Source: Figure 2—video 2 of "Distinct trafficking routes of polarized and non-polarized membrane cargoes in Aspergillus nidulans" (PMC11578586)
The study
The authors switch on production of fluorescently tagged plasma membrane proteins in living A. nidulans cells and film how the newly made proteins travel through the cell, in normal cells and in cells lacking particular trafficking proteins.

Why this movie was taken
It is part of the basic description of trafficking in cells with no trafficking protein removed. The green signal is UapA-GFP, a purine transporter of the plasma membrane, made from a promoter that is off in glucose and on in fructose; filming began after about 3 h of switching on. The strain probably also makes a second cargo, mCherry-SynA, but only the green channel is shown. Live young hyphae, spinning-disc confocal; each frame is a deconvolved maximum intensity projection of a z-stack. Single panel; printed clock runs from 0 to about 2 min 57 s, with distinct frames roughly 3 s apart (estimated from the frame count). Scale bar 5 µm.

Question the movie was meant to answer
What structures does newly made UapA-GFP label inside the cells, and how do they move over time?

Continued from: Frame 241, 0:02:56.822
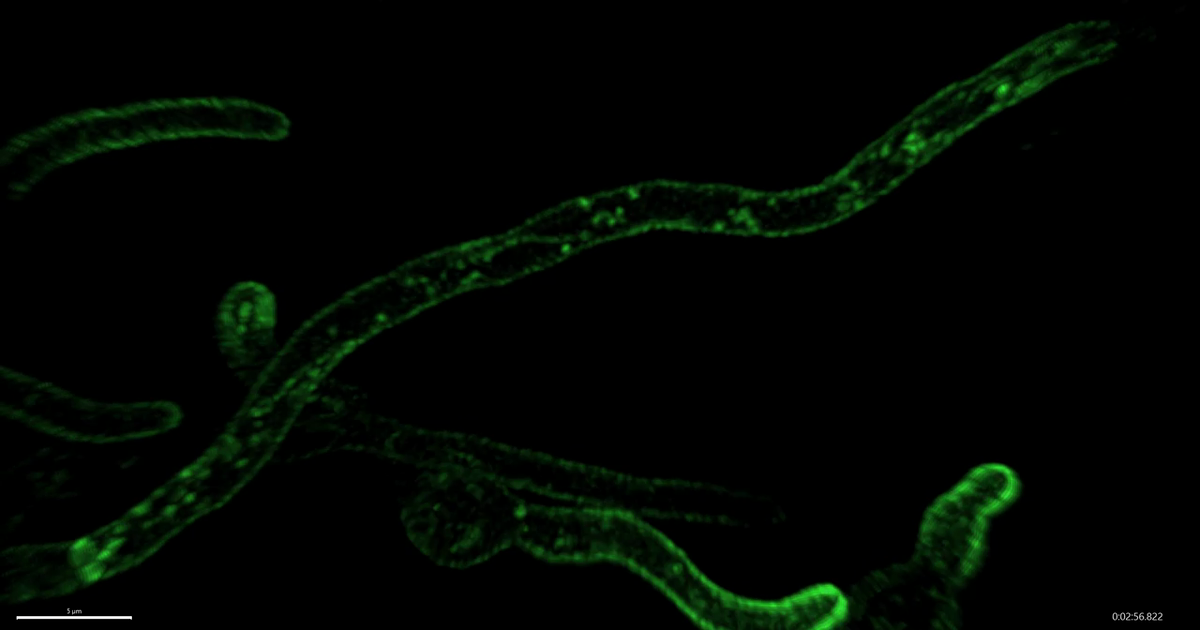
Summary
UapA is inserted into the ER as it is made, exits in COPII-dependent carriers and enters the plasma membrane. About 3 h after fructose switched on the promoter, these hyphae already hold UapA both inside and at the surface (0:00). Over 3 min the surface pool keeps its outline. Flanks dim by roughly 15%, about as much as the rest of the long hypha, which suggests bleaching and could hide modest delivery. The long hypha's tip does not measurably advance.

Inside, UapA-carrying strands, probably largely ER, and puncta reorganise within seconds. Between septum and mid-hypha they alternate between beaded and continuous forms (beaded at 0:38, continuous by 1:44, beaded by 2:06, aligned again by 2:38). Yet many elements are anchored: a punctum behind the crest stays within about 0.6 µm along the hypha from 0:19 to the end, one about 5 µm behind the tip holds for over 2 min, and a crosswise strand past the crest lasts from about 1:35 to 2:53 before becoming a cluster of puncta (2:57). An elongated body near the crest lasted only about 6 s (2:28 to 2:35). UapA also gathers just ahead of the septum from about 1:50, reaching about twice its early level. Local remodelling around anchored sites fits most of this.

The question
The movie answers partly. Newly made UapA labels four structures: plasma membrane along the flanks, a bright septal band, thread-like or looped internal strands, and puncta that lie singly, in clusters or in rows resembling beads on a strand (0:00, 0:38, 1:44). Strands and puncta rearrange and flicker locally within seconds, most puncta that can be followed stay within about half a micrometre, and their net drift is close to zero. A few bodies near the apex do move tipward, one covering about 2.4 µm at 0.25 µm/s to reach the apex by 2:28. Puncta moving too far between 3 s frames would escape tracking. Without second markers, ER, exit sites, carriers and endosomes cannot be told apart. No insertion event is resolved, so lateral delivery is compatible with these frames but not demonstrated.

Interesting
1. Two shorter cells carry strong UapA at their tips throughout, while the long hypha has no apical cap. Earlier work found the same contrast for a similar cargo, the proton pump PmaA: present at germling tips but, like transporters, absent from the apex of mature hyphae [PMC9021693]. Developmental stage is therefore the likeliest explanation, though endocytosis or expression level could add to it. Following one cell from germling to hypha, and blocking endocytosis, would test this.

2. UapA is bright at the septum, and puncta gather just ahead of it from about 1:50, doubling the signal there while the band itself dims. Two apposed membranes could explain the band; local delivery or endocytosis could explain the puncta. I am confident of the gathering, unsure of its role. Bleaching the septum and watching recovery, with exit-site and endocytic-patch markers, would help.

3. The crosswise strand lasts over a minute at a site that holds a punctum from the first frame, then becomes puncta. It may be an anchored ER tubule or tethered carriers; my confidence is low because of projection. Faster single-plane imaging with an ER marker and COPII marker, plus actin or microtubule disruption, would test this and the tipward runs near the apex.

